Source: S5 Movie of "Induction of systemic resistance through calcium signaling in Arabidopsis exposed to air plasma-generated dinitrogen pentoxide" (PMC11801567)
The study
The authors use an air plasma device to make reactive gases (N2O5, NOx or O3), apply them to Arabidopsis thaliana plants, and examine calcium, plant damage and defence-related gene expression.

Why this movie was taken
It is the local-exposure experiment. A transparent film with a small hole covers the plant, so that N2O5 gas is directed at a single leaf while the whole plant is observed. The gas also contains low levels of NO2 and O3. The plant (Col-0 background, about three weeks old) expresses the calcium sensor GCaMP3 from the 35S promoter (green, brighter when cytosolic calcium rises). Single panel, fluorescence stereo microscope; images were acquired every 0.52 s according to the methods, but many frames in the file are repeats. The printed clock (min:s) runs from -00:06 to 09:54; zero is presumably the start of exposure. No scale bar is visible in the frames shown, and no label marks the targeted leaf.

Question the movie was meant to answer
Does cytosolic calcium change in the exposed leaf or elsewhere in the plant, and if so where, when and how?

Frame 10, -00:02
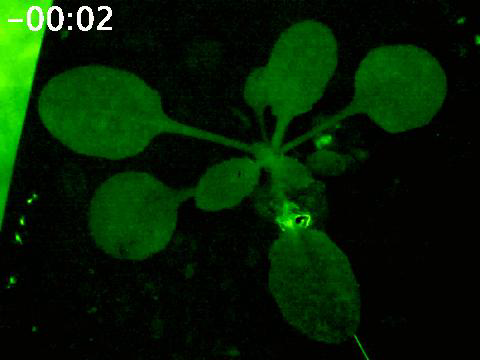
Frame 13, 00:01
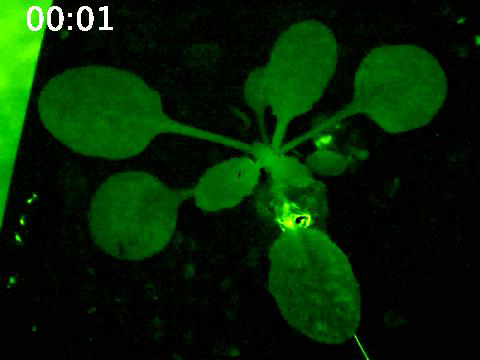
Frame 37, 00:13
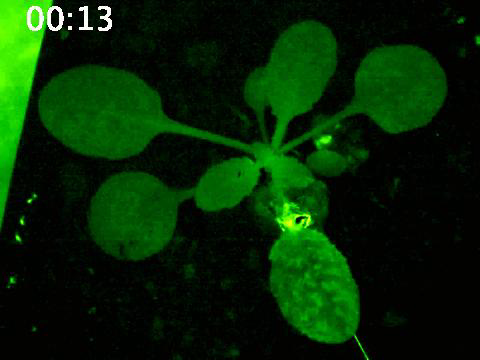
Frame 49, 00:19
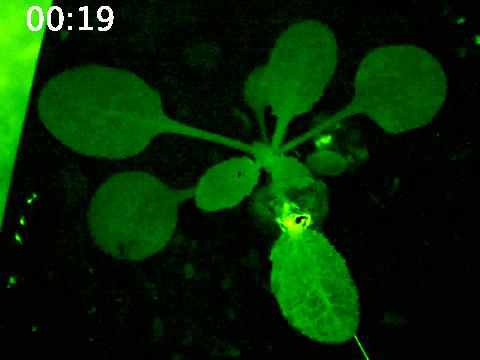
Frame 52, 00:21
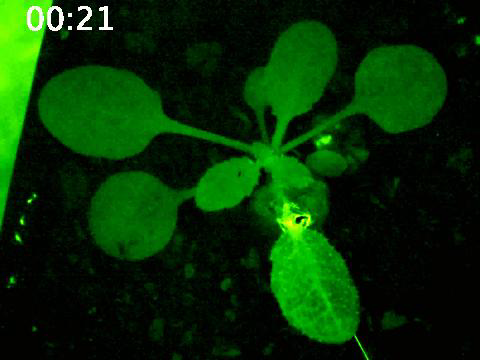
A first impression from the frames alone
The first calcium response is a mosaic prefigured by blotches present before exposure. The frames show faint blotches before time zero. From about 5 s the same places brighten sharply as separate patches, and the gaps fill by about 16 s. No ring or single front leaves a point. Each patch spans many cells, so groups of tissue respond together. Inference: the mosaic may map patchy stomatal opening or gas-filled mesophyll compartments, so that N2O5 enters by sector and the cells between are reached later through the airspace or by relay. Higher sensor level or higher resting calcium in those patches are alternatives. If stomatal patchiness is the cause, the calcium image becomes a map of gas entry.

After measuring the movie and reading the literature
Faint pre-exposure leaf blotches respond to gas first
In the one leaf targeted by the gas, small areas that already glowed slightly brighter before exposure raised their calcium signal a few seconds before their neighbours, but other leaves do not show this clearly and the cause is untested.

When N2O5 gas reaches a single Arabidopsis leaf, the calcium signal does not rise evenly. Separate patches light first, at about 5-6 s, and the gaps fill by about 16 s. The first reader's claim, that faint blotches before exposure foretell these patches, holds in this leaf, 1 of 1. The cause could not be tested: there are no stomatal, thermal, ABA or calcium-insensitive controls.

The blotches are repeatable and about twice as strong as in four sibling leaves. Using separate frames for predictor and baseline, locally brighter tissue crosses threshold earlier: rho -0.55, beyond all 234 spatial shifts, bootstrap interval -0.64 to -0.46. The brightest tenth starts at 6.5 s and the dimmer half at 10.2 s. Fifteen of 16 early patches lie on locally bright tissue; 9 of 11 resting blotches fire early and 2 late. One side of the leaf also leads, but the link holds in both halves.

Generality is poor. Of 21 leaf regions in the other gas movies, one N2O5 region shows a weak link, one O3 region shows the reverse, and 19 lie within their nulls. Degrading this movie does not abolish the effect, so noise is not the whole reason. Those plants were exposed differently, so this is absence of support and not a matched control.

What the blotches are is uncertain. Compared at equal times, their contrast doubles, vanishes and reverses while the leaf brightens. But early patches also decay early. Compared at each pixel's own peak, contrast is 0.64 to about 1.0 of its resting value, against 1.5-2.1 for a fixed gain. Uneven sensor amount alone is thus disfavoured; raised resting calcium and a fixed additive glow both remain. Patchy gas entry, patchy sensitivity, or a leak or handling response before zero could each explain the order. The stronger blotches in the targeted leaf keep that last rival alive.

The source paper reports a scattered start and suggests stomata, and Fig 4A shows this mottled leaf. Its spots are near-cellular, about 2000 um2; these patches are about 0.15-0.5 mm2. The nearest other work, PMC10582025, shows with ABA and mutants that stomata set calcium timing to a leaf volatile. What remains new is narrow: in one leaf, the image before exposure locally predicts which tissue responds first. Minutes of pre-gas imaging, ABA closure, thermal imaging and a calcium-insensitive GFP in several locally exposed leaves would decide.

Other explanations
1. Leak, handling or earlier exposure had already begun the response before clock zero (0.3; can coexist with patchy entry). For: only the targeted leaf has about twofold stronger blotches; dip at frame 9 suggests something moved over it. Against: blotches do not grow over frames 1-21. The movie starts only 6 s before zero.
2. Uniform entry but patchy sensitivity (0.25). Fits all timing data as well as patchy entry; nothing here separates them.
3. Fixed fluorescence pattern. (a) Multiplicative, more sensor or thickness (0.1): against, own-peak slopes below gain and peak/F0 falls with resting brightness (rho -0.52); early by plain dF could partly follow from higher gain, but self-normalised timing is also early. (b) Additive glow in tissue that differs in structure (0.2): fits own-peak slope near 1; it does not by itself cause early onset, so it would need a structural link such as thin or airspace-rich tissue.
4. Dark gaps are water-soaked and delay gas (0.07). Predicts dim and late; against: gaps reach the same brightness within 16 s.
5. Noise or compression (<0.02): r 0.95, shift null.
6. Relay from patches: onset rises 7.0 to about 10 s over the first 0.3 mm, then is flat to 0.8 mm; blur gives a similar slope, so unresolved.

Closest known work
Nearest: PMC10582025 (opened, passages): GCaMP3 Arabidopsis; gaseous Z-3-hexenal raises calcium in guard cells, then mesophyll; ABA-closed stomata delay it, but not in slac1 or ost1. Same: pores set calcium timing to a gas. Different: another gas, cell-scale or whole-leaf measures; no patch map or resting predictor in the passages read. PMC11801567 (source, opened): scattered start and the stomatal suggestion. PMC7332885 (opened, passages): stomatal patches of a few mm to cm, often vein-bounded; no calcium imaging. PMC3779832 (opened, passages): patchy conductance in sunflower after vein cutting; no calcium imaging. PMC9231731 (opened): N2O5 immunity; no match for stoma, calcium or patch. Left as new: in one leaf, a pre-exposure sensor image locally predicts the order of response. 8 searches did not find that.

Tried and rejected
Raw-threshold bias: dF/F0 and self-normalised timing keep the effect. Large-scale gradient: scales 4-15 px give -0.46 to -0.55, and both halves hold. Shared noise: separate frames used. Drift: <=0.35 px through frame 59. Vein compartments: resting blotches barely relate to the later vein-bright map (-0.13), so vein-bounded sectors are not shown. Low sensitivity as the sole reason for absence in S2: rejected. My own earlier argument that vanishing contrast proves raised resting calcium: weakened by the own-peak test. Return of the blotches later: not seen to frame 401 (-0.15 to -0.08), but leaf curling weakens late maps.

